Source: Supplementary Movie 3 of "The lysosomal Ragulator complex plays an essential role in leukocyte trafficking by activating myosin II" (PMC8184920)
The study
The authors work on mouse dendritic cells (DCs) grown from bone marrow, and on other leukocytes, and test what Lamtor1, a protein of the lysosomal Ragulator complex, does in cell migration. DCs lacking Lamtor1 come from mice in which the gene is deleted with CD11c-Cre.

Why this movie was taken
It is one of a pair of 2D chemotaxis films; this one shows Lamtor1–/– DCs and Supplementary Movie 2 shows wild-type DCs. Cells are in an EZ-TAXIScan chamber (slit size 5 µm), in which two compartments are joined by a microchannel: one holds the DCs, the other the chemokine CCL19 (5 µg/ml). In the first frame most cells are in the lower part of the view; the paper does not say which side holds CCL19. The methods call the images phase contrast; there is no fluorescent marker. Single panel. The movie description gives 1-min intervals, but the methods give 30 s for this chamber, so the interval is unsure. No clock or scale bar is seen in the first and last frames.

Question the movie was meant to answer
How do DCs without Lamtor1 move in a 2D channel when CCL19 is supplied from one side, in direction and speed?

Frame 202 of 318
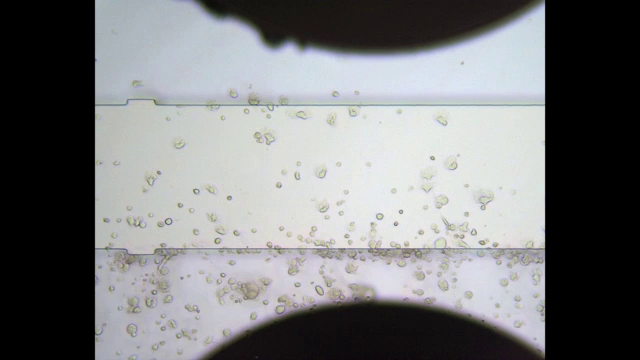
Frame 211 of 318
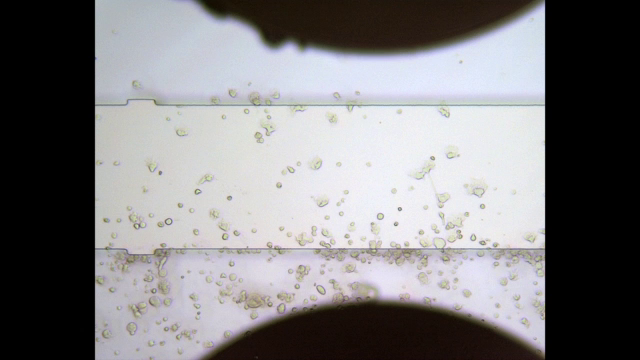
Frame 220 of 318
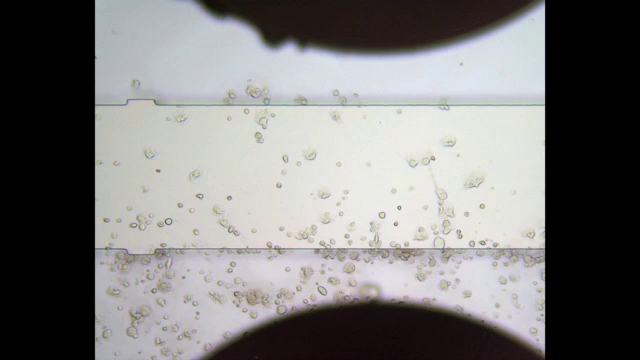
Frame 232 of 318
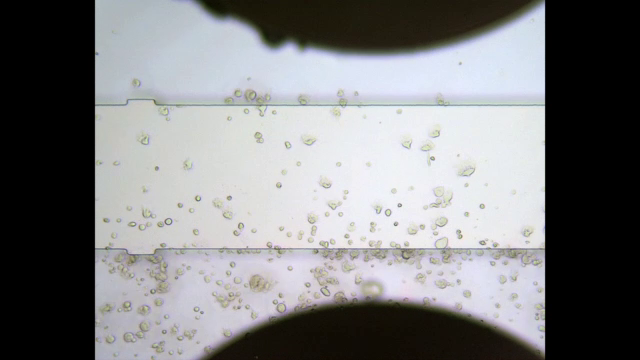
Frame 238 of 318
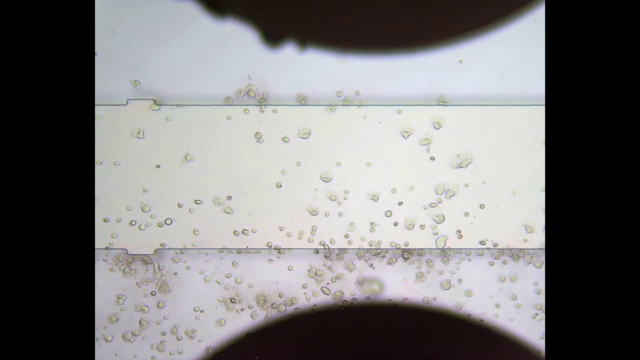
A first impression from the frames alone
A very long thin strand forms between an advancing DC and a cell behind it, thins without towing that cell, then detaches and shrinks to a stub. Seen: the strand lengthens around frames 209-227 to roughly a fifth to a third of the channel length while the front cell keeps advancing. It is gone by about frame 232, and the compact cell has barely moved. Inference: the front motor is strong enough to draw out a tether or an unreleased rear, but the rear is released late. Known: Ragulator has been linked to myosin light-chain activity at the leukocyte rear, so slow rear release would fit Lamtor1 loss. A nanotube-like cell-cell tether would look the same, and this film is more crowded than the wild-type one.

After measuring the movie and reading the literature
A crawling cell's long tail lets go late
In one film, one immune cell lacking Lamtor1 crawled forward with a thin strand behind it, probably its own tail, which stayed stuck to things behind it for about 30 images, then came free and shortened to a stub.

The test that would settle ownership, two-colour membrane labelling, cannot be run on this film; nor can a genotype test, with one 2D film of each kind. What follows rests on one event in one film.

A thin strand behind one advancing dendritic cell is real, but its history differs from the first reading. The film holds 106 different images, each shown three times. In the six unobstructed images of frames 209-224 the strand stands out by about 10-12 grey levels against a flank variation below 1. Its clear stretch is 23-25 px in 212-224, about 0.17 of the channel; earlier, leader and anchoring bead are 48 px apart, 0.34.

Contact with the compact cell did not start it. A strand is behind the same leader from about frame 131, reaching the channel entrance past a spindle-shaped bead, then ending at the bead (171-203), then at the compact cell from about 206-209. Other cells lie on it at 182-206, where contrast is barely above its surroundings, so continuity is inferred. At 227 the far end is free, and it shortens over about five images to a stub still visible at 239. This fits the cell's own tail better than a nanotube drawn from a neighbour.

Whether the tail bears load is open. Leader speed is 2.2 px/image early, 2.9 at 206-224, 1.5 at 215-227 and 3.4 after release, but the slow window was picked after looking and the track jumps where another cell crosses. The compact cell creeps at 1.2 px/image while attached and 0.3 after, but 0.7 just before.

Lamtor1 as cause is untested. By eye, not blind, the knockout film has about four long strands or stretched cells, the wild-type film two short ones at the chamber edge, with large bodies no more numerous in the knockout. Against this, the knockout film starts more crowded, most of its sampled movers have compact rears, and the automatic strand count failed its positive control.

The source paper reports impaired uropod retraction in 3D collagen but plots only velocity, direction and adhesion in 2D. Long unretracted tails in 2D are known in neutrophils, including in this device. What is left is one new example of a familiar behaviour; density-matched films, scored blind for tail length and hold time, would show whether it matters.

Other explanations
1. Cell-cell tether or nanotube drawn from the compact cell: about 15%. For: the strand ends on that cell at 209-224, and the cell is teardrop-shaped toward it at 224. Against: a strand is there over 20 images before that contact, and the compact cell keeps no visible stub.
2. Composite of the leader's tail with processes of the bead or following cell: about 8%. For: a second cell lies on the line at 185-206 and crosses near the leader at 209-215. Against: similar line and same apparent owner before (161-171) and after (215-224).
3. Artefact (scratch, compression, repeated frames): under 2%. The strand moves with the cell across different images at high contrast. The wild-type film has a fixed scratch-like mark, not counted.
Separate question, compatible with the main explanation: crowding and anchors, not genotype, set the long hold, about 60%. For: the holds are an edge, a bead and a neighbour; small and large bodies in the channel number 16 against 3 at the start. Against: the gap closes to 23 against 19 by the end, and large bodies are not more numerous in the knockout (crude). Not density-matched, so untested.

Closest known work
Nearest opened: PMC8184920 (source). Same cells, late rear release with long tails, but in 3D collagen; the 2D channel is reported as normal in speed and direction.
PMC9630475 (opened, passages): H. pylori-infected human neutrophils become highly elongated in the same EZ-TAXIScan device from a uropod retraction defect; blebbistatin and Y-27632 act similarly. Different cell and cause.
PMC3808352 (opened, passages): Filamin-A-null mouse neutrophils retract tails poorly in a Zigmond chamber, more than doubled length, low RhoA and p-MLC. Different cell and gene.
What is left as new: one example, in the 2D channel, of a tail held in turn on edge, bead and neighbour; no new mechanism.
Abstract openings only, not opened: PMC12456409 (galectin-9, DC uropod contraction), PMC8487646 (Rab7b, lysosomes and myosin II in DCs), PMC9786993 (migrasomes), PMC5024327 and PMC7869423 (nanotubes).

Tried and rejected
Automatic ridge detector on both 2D films: failed its positive control (the known strand was listed in one image at most at its main threshold, and most wild-type hits were the fixed scratch), so its counts are not used. Blob count: crude crowding measure only. Formation by contact with the compact cell: rejected, the strand is earlier. Immediate elastic snap-back: not seen; shortening takes about 5 images, though a fast first part between images cannot be excluded. Braking of the leader by the strand: not kept as a finding, because the slow window was chosen after looking and the track jumps at 212-215. Towing of the compact cell: undecided, since it moved before attachment too.

